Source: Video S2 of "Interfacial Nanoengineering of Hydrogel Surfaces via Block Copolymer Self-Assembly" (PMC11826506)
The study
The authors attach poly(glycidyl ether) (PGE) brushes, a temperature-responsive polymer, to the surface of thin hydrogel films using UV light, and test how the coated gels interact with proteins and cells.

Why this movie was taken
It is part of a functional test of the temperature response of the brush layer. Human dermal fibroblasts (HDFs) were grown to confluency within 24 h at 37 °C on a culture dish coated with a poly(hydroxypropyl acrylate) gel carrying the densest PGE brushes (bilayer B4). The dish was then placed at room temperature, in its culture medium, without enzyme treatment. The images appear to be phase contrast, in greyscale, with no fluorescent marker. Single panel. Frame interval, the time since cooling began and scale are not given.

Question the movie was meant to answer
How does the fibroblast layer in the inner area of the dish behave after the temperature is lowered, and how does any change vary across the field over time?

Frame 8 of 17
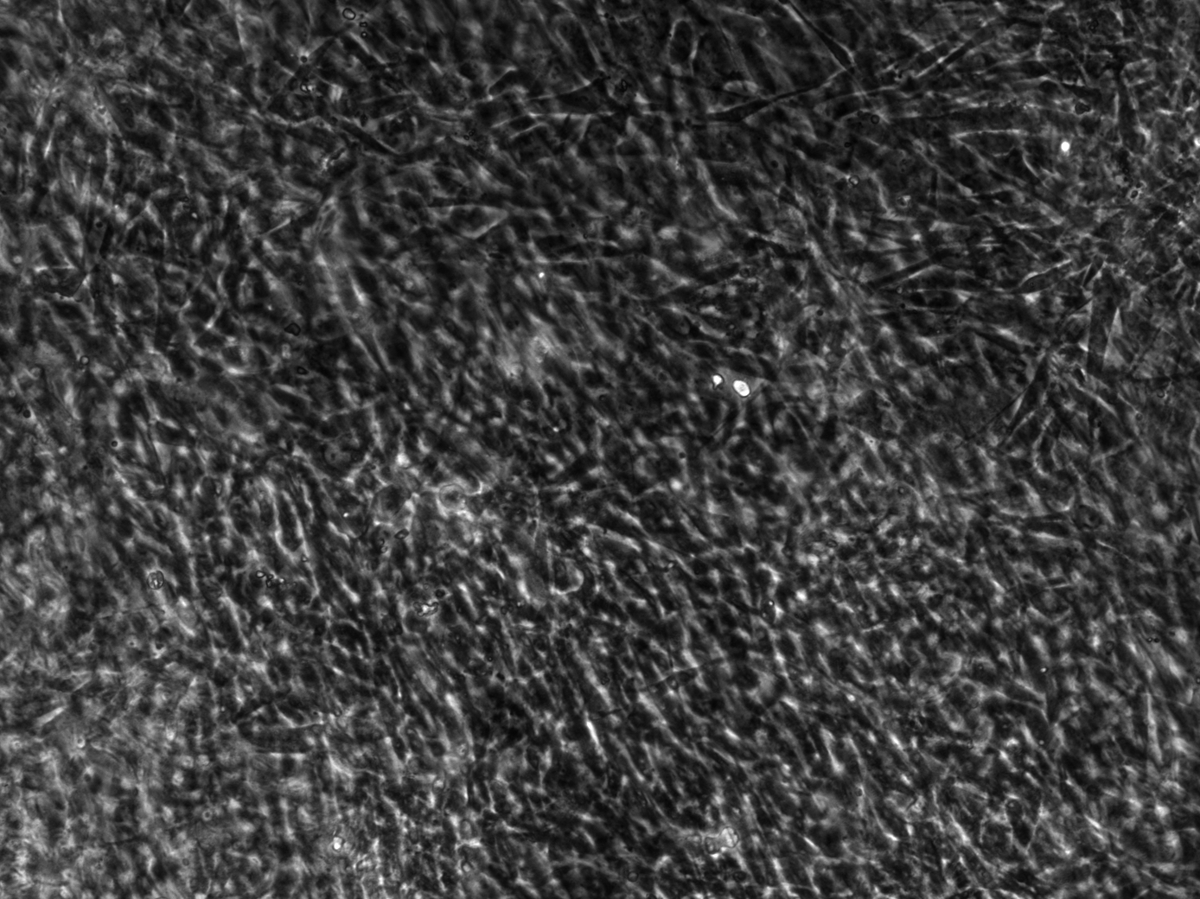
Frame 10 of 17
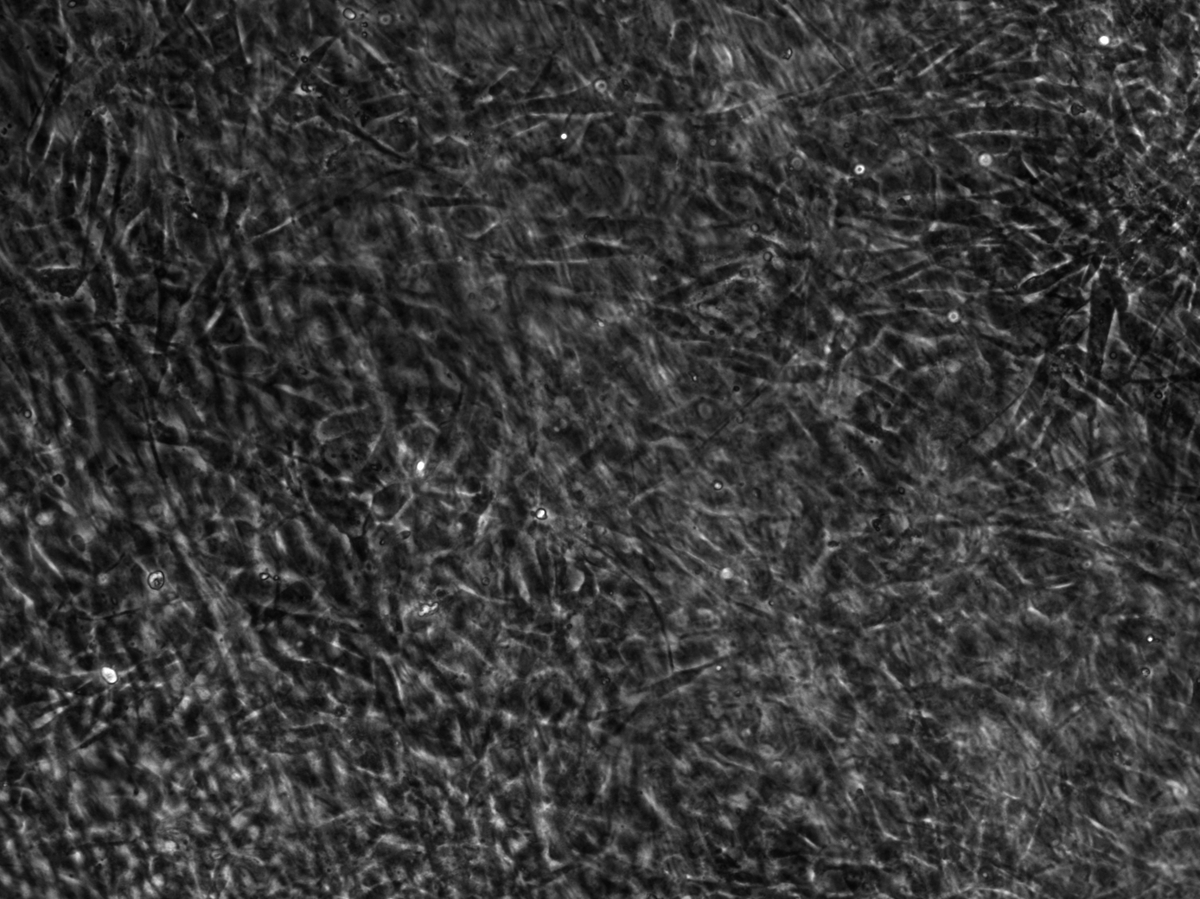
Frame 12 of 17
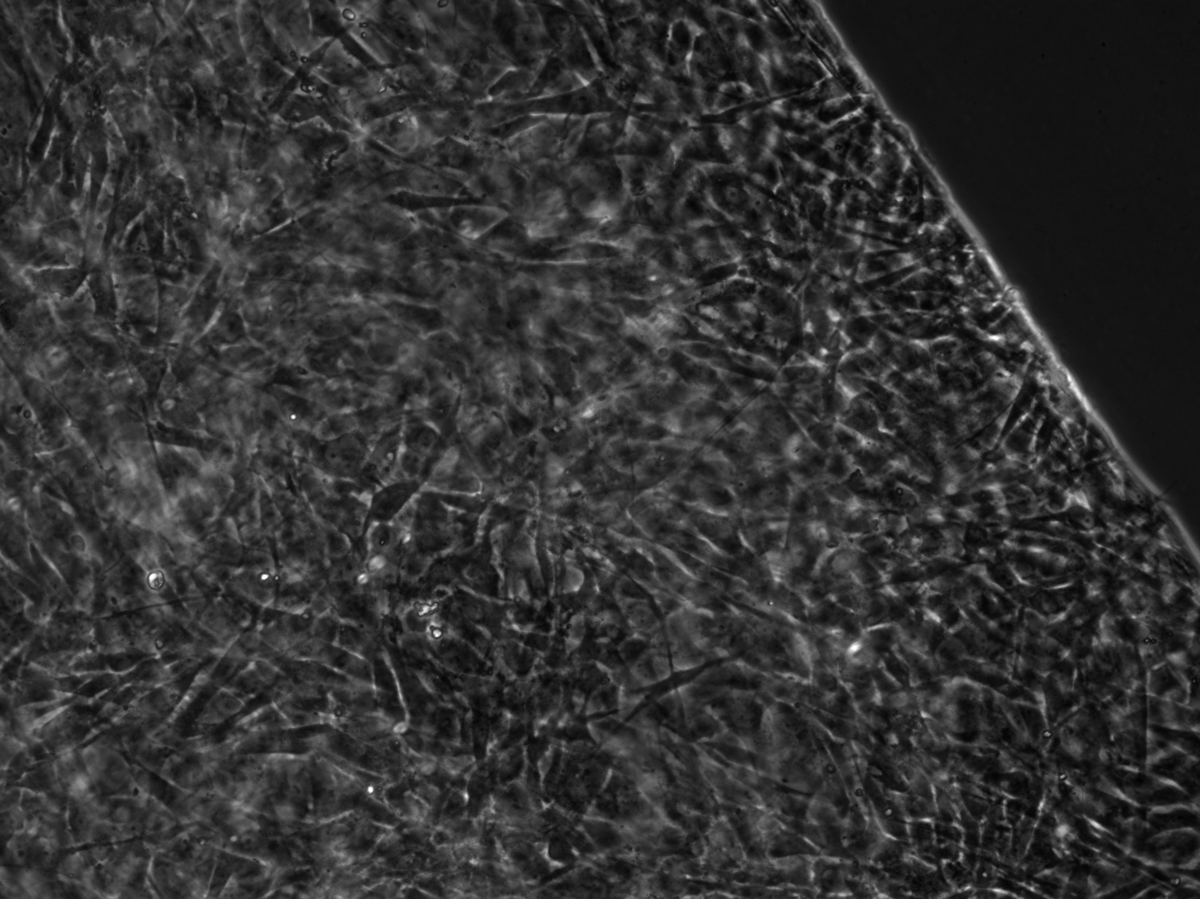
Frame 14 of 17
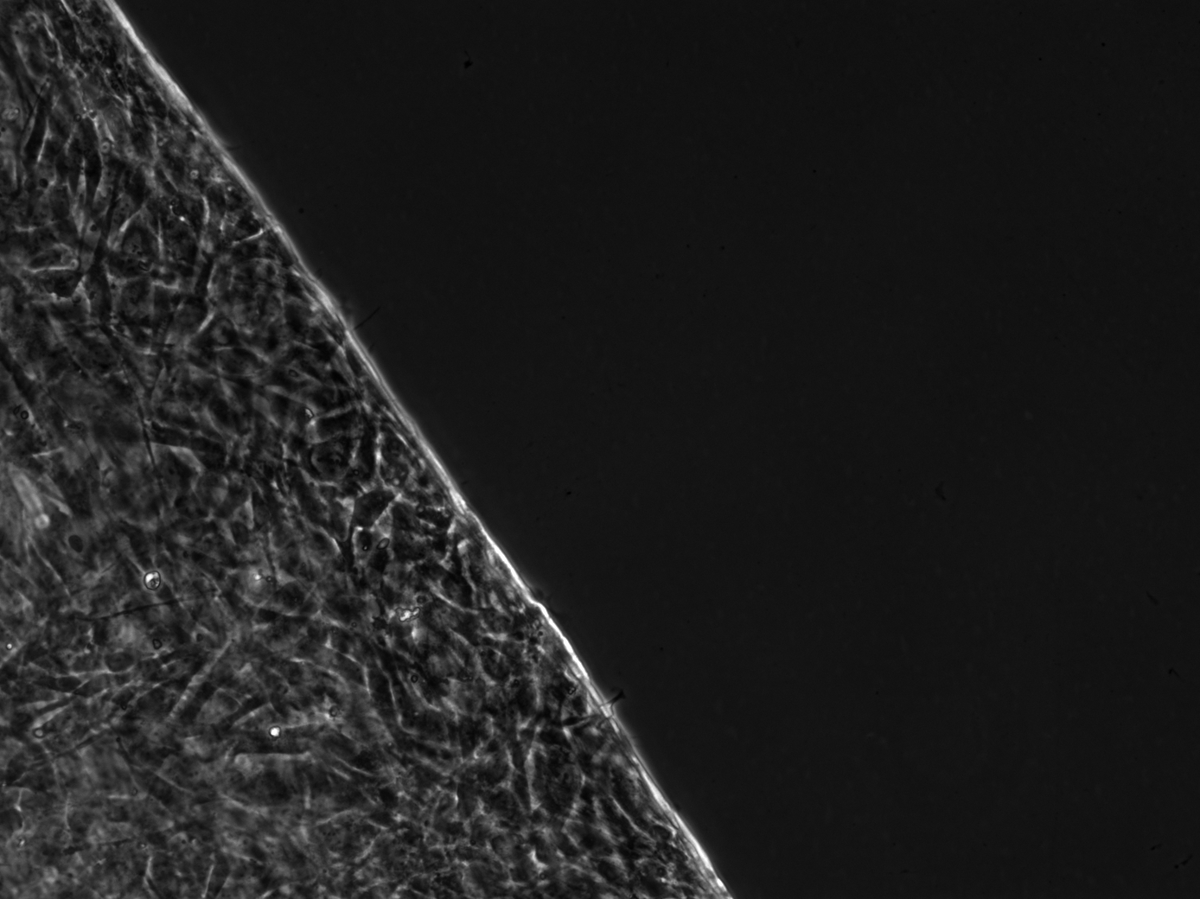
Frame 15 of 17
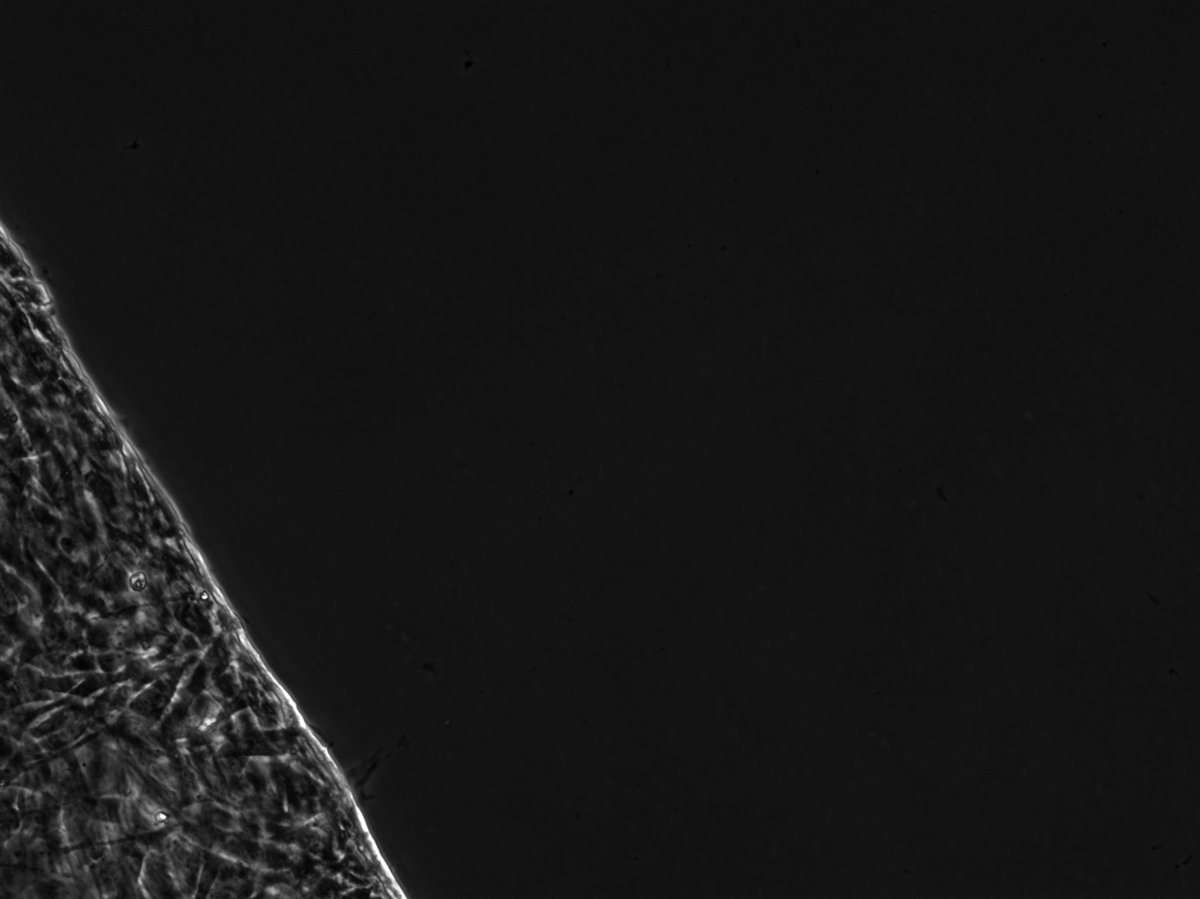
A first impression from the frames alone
A few strong attachments may pin the peel front locally and then let go. Seen: in frame 13 the front is nearly straight except at its lower end, where it bends toward the bare side at the long dark strands. From frame 12 to 13 the upper part advances more than the lower part. From 13 to 14 the lower part advances more, the bend is gone, and the strands are replaced by short projections and small fixed remnants. The front therefore tilts one way and then back, instead of pivoting steadily. In frame 15 new strands trail near a slight kink, but that end is not clearly lagging. Inference: the strands may be load-bearing tethers (stretched processes or matrix) that hold the front back until they break, so this almost clean release surface would carry sparse strong spots. The notes describe the strands and the pivoting separately but do not link them. The case rests on one clear lag and catch-up.

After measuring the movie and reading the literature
A peeling cell sheet snags once at strands
As a cooled layer of skin cells folds back and peels off its dish, its edge lags sharply at one group of dark strands and has caught up by the next frame, leaving small fixed marks where the strand tips were, but at five other strand sites the edge lags little or not at all.

The limits come first. Whether strands caused the lag was not tested: there is no label, no force, and release happens between two frames in which the front moves about 300 px. A census of strand sites along the fronts of frames 12-15 also goes against a general rule. It found 6 sites, of which 1 has a large lag (28 px), 1 has 9 px and 4 have 1-2 px; lag does not rise with the amount of strand.

What is seen is clear. The edge crossing the field in frames 12-16 is a fold. Cells ahead of it stay in place while an overlying layer moves about 1.5-1.6 times as far as the edge (the second interval rests on 12 matched patches). Strands between fold and dish are therefore placed where they could carry load.

In frame 13 the front is straight to about 2 px over y 200-700, then bends toward the bare side by up to 43 px at its lower end, where the dark strands meet it. By frame 14 the bend has gone, and that end has advanced 311 px against 258 px higher up. The front's angle runs 34.5°, 37.3°, 34.6°, 31° in frames 12-15, and 29° in frame 16. The turn outlasts the strands, so most of the tilt reversal is probably plain rotation.

Of 7 strands or stubs, 4 have fixed marks on their distal parts through frame 17 and 3 do not. Chance gives such closeness in 0.06-3.5% of random positions. This suggests attached tips and, for one thin strand, breakage along its length. Particles already on the dish could have been the anchors; the movie cannot exclude that.

I hold it about 55% likely that the strands caused the one large lag, and 40% that a wider curve or unseen patch beyond the corner did. Video S1 shows that a point attachment can hold the edge of such a sheet (8 px at dark debris, 49 and 63 px at the flanks), but that is debris, and no release is seen.

The paper says detachment "progressed evenly"; the text passages, Figure 4 and Figure S12 show no strands, lag or residue. The nearest paper opened describes retraction fibres of single rounding cells; pinned peel fronts are known in engineered joints. What is left as new is one event in one sheet. Faster imaging of many strand sites, with membrane and fibronectin labels on the bare dish, would decide it.

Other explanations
1. The frame 13 bend belongs to a wider curve beyond the image, or to an unseen sticky patch or debris, with strands as bystanders: about 40%. For: the apex is cut by the corner; 4 of 6 strand sites have almost no lag; frame 12 steepens at its visible lower end. Against: the bend exceeds a quadratic extrapolation and is absent in frames 14-15.
2. The marks are pre-existing particles that acted as anchors, as the S1 debris does: about 30%. It would still allow pinning. For: about 50 dark marks lie on the bare dish, and those under the sheet cannot be seen earlier. Against: several are elongated on the strand axis.
3. Strands trail slack: about 10% for the 4 with marks; open for the 3 without. Against: straight, and marks at their tips.
4. The front simply rotates. Likely for most of the tilt reversal, since the turn goes on to 31° and 29° afterwards; it does not explain the local bend.
5. Artefact (drift, duplicates, threshold): below 5%. Drift is at most 0.5 px and no frames repeat. Halo may add a few px to the lag at strand bases.

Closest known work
Nearest opened: PMC10165398 (passages). Single HeLa cells leave retraction fibres as they round up; tips stay in mitosis but slip in Accutase. Same: processes trail to a surface as a cell body withdraws. Differs: single cells, enzyme or mitosis, no sheet or peel front.
PMC5703941 (passages): strong patches pin the crack front in peeled copper/epoxy joints. Same mechanics; engineered, not tissue.
PMC8069541 (passages): ligament cell sheets on PGE, 4.9 ± 8.1 min; front not tracked in the passages read.
PMC11577427 and PMC7563243 (passages): sheet release from related brush coatings; no pinning in passages read.
PMC7289836 (passages): ultrasound release; no front pinning in passages read.
Not opened, abstracts only: PMC9786993 (retraction fibres behind migrating cells) and PMC13479789 (stick-slip delamination of MoS2).
WHAT IS LEFT AS NEW: one instance of a thermally released fibroblast sheet whose fold lags at strands that are gone in the next frame, with fixed marks at tips. The search covered open papers only; the authors' Soft Matter 2018 and Acta Biomaterialia 2017 and 2021 papers on PGE sheets were not read.

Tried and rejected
General pinning by strands: not supported. 1 of 6 sites has a large lag, 4 of 6 have 1-2 px, and lag is unrelated to strand amount.
Whole tilt reversal caused by release: rejected, because the turn continues in frames 15-16.
Free-margin reading of the edge: rejected, because stationary cells lie ahead while the flap moves faster than the edge.
Fixed camera pattern as the stationary texture: bare dish sd 1.1 against 22.8 grey levels.
Frame 12 front below y of about 540: discarded, off the image.
Edge under load from cell displacement near the fold (10-19 px within 100 px): kept out of the case, because patch correlations are about 0.5 and the search was limited to 25 px.
Strain at the frame 13 strands: could not be measured.

